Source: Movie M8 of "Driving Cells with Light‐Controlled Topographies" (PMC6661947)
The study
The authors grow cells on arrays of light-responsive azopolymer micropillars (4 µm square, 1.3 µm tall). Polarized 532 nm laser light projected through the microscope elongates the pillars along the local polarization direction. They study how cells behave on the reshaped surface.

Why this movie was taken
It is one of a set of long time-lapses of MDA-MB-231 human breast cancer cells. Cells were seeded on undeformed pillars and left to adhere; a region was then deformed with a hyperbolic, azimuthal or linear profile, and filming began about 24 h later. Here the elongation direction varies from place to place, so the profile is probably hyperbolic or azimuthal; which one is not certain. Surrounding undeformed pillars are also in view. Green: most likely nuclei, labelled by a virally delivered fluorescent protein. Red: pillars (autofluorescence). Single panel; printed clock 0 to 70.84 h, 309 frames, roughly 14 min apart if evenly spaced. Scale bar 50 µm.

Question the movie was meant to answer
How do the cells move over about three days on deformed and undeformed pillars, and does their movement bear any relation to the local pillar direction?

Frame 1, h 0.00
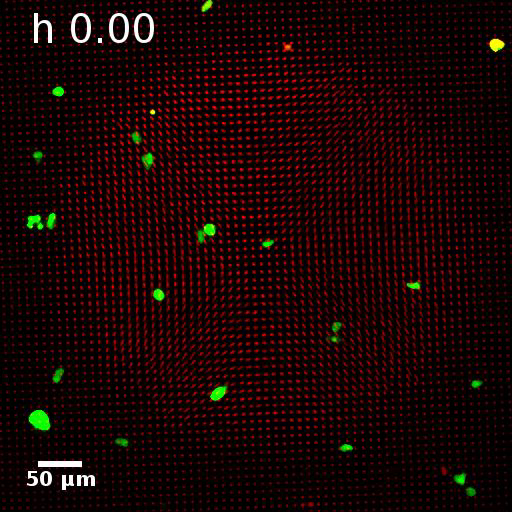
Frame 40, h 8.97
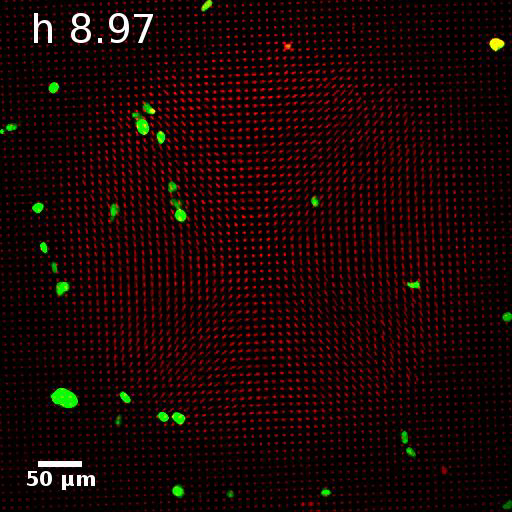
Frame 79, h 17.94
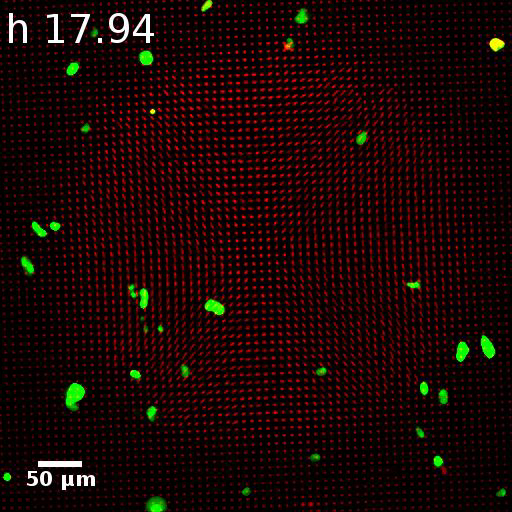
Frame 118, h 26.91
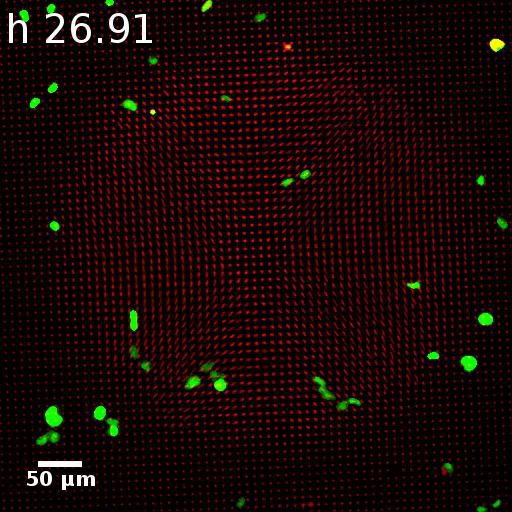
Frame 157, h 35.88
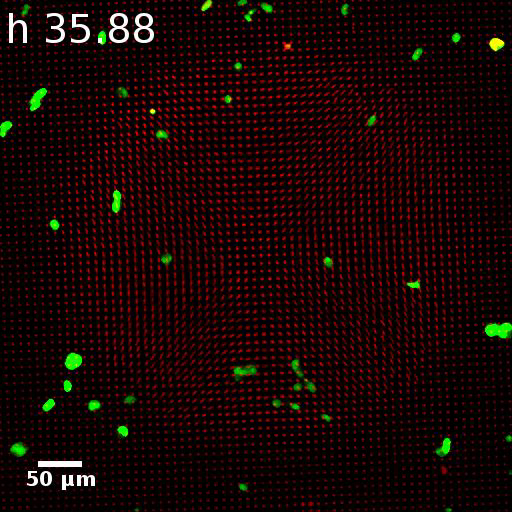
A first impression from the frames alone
Guidance may depend on how pillar elongation registers with the square lattice. Measured earlier: displacement alignment is 83% on the steep flanks but 57 to 65% on the slants. Seen: flank pillars elongate along a lattice axis, so neighbours line up end to end like broken rails; slanted pillars do not join the same way. Inference: cells may respond to rail continuity or gap size as well as single-pillar shape, allowing bridging adhesions along lattice rows. A faster-turning axis or unequal elongation on the slants is the main alternative. If lattice registration matters, the same elongation would guide differently depending on angle to the array.

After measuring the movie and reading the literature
Pillar-grid direction may bias cells' guidance by pillars
Breast cancer cells followed stretched micropillars best where the stretch ran along a row of the pillar grid, and in the one movie with pillars stretched obliquely their average direction lay about 15 degrees off the pillars, toward a row.

What this needs and lacks comes first: uniform patches at several angles in one dish, a rotated array, and adhesion imaging. With one field per pattern, lattice registration as a cause is untested.

The reader saw that cells in the hyperbolic movie follow pillars well on the flanks and less well on the slants, and proposed that end-to-end continuity along lattice rows matters. The contrast is real. After re-tracking nuclei and measuring pillar axes, 89% of 159 flank displacements lay within 45° of the axis, against 75% of 418 on the slants. But flank pillars are also more elongated (0.36 against 0.29). Top and bottom pillars, nominally along the other row, guide worst, with elongation 0.20. Rows without strong elongation are not enough.

Other movies help. Across M7, M8 and M10 an on-row advantage remains after allowing for elongation, axis turning and a vertical bias (pooled 0.123, CI 0.082-0.164). In M8 alone it is marginal, and it is not significant without correcting a measurement bias found on synthetic pillars. The linear movie, M9, has pillars uniformly 36-38° off the row and hardly any turning. Guidance there is weaker than on on-row pillars of matched elongation and equal pitch in M10 (0.32, n199, against 0.58, n91; difference 0.26, CI 0.10-0.44), though not significantly so in the more elongated stratum. That speaks against axis turning as the cause.

In M9 the mean direction is also shifted: motion 19.5° to the row (CI 14-26; 228 segments, 114 tracks), nuclei 21.7° (CI 16-29; 93 tracks). The nuclear angle survives image rotation. The shift is modest cell by cell: of 135 larger displacements, about 36 lay within 10° of 20° and 29 within 10° of the pillar axis. A small horizontal bias outside the patch could account for part of it, and the central and lower-half subsets do not exclude the pillar axis. Motion deflection is clear in M9, slight in M8, and not significant in M7 or M10. The (1,1) diagonal lies nearer the M9 pillars than the row does, yet cells shift away from it, which a simple rail account does not predict.

Best reading: shape and lattice registration both contribute, about 60% likely. Gaps and bridging adhesions are inferred; none was measured.

The paper pools all angles and does not make this split in the text and Figures 1-3 that I examined (supplement text). Guidance by pillar rows, gaps and elliptical posts is known. What may be new is an intermediate direction on oblique pillars, seen in one field.

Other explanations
1. Unequal elongation. Partly true: strong predictor (1.58, CI 1.20-1.98 per unit) and unequal between M8 sectors. As the only cause it does not explain the M9/M10 difference at matched elongation or a shifted mean angle. About 20% as the whole explanation.
2. Edge of patch, crowding, common streams or a general horizontal bias in single fields. Not excluded: one field per pattern, M9 cells mainly near top and bottom of the patch, small horizontal bias outside it, a remaining vertical term in the regression (0.075). Against: M9 nuclei at r<100 px are also shifted (14.7°, CI 6.6-29.3), but from only 18 tracks. About 12%.
3. Faster-turning axis on the slants. Against: the turning term is positive, not negative (0.156, CI 0.05-0.26), and M9 hardly turns yet guides weakly. About 4%.
4. Measurement bias from neighbours merging along rows. Real at 7.86 px, corrected; absent at 9.6 px where the effect is largest. About 4%.
5. Preference for another lattice direction such as (2,1) at 26.6°: compatible with the M9 mean, not tested separately; it would also be a lattice effect.

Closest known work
NEAREST OPENED: PMC7642591 (review, passages). It reports fibroblasts on pillars with some preferential movement at 0 and 90° (Tzvetkova-Chevolleau 2008), neurites along pillar rows, more so as row spacing grows, aligned elliptical microcones orienting axons (Simitzi 2015), and gaps in ridge grids redirecting cells diagonally (Hamilton and Brunette 2005). Same: cells read rows, gaps and pillar shape. Left as new: setting pillar shape obliquely to the lattice, and a mean direction between the two.
PMC6955749 (passages): osteoblasts on hexagonally arranged pillars prefer short inter-pillar paths; stress fibres follow the rows. Round pillars.
PMC4348627 (passages): elliptical microposts on a hexagonal lattice align stress fibres with the ellipse. The angle between ellipse and lattice was not varied in the passages read.
PMC5394287 (passages): carcinoma cells on ridges; wider spacing weakens guidance through relaxed adhesion confinement. Continuous ridges.
PMC4987756 (abstract only): light-shaped azopolymer pillars, materials.

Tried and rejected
Nuclei on undeformed pillars seemed to prefer the lattice (cos4 about 0.2 in all four movies), but this vanished or turned negative after rotating images 45° before segmentation: mainly a pixel-grid artefact, so not used. The same artefact may inflate the nuclear deflections in M7, M8 and M10, for which only undeformed nuclei were rotation-tested; the M9 nuclear angle was tested and held.
Deflection in motion: sin2 0.076 (0.006-0.154) in M8, 0.023 (-0.028 to 0.081) in M7, 0.232 (0.131-0.323) in M9, 0.122 (-0.023 to 0.262) in M10. At 8- and 12-frame lags it is absent or too imprecise in M8 and M7, still present in M9 (14.6° and 18.3°), mixed in M10.
Line contrast of the red pattern shows 0/90° rows and a weaker 45° family, no rail near 20-25° at 5° sampling. End-to-end gaps were not measured (pitch 8-10 px). M14: cells not measured. MDCK movies M11-M13 not opened.

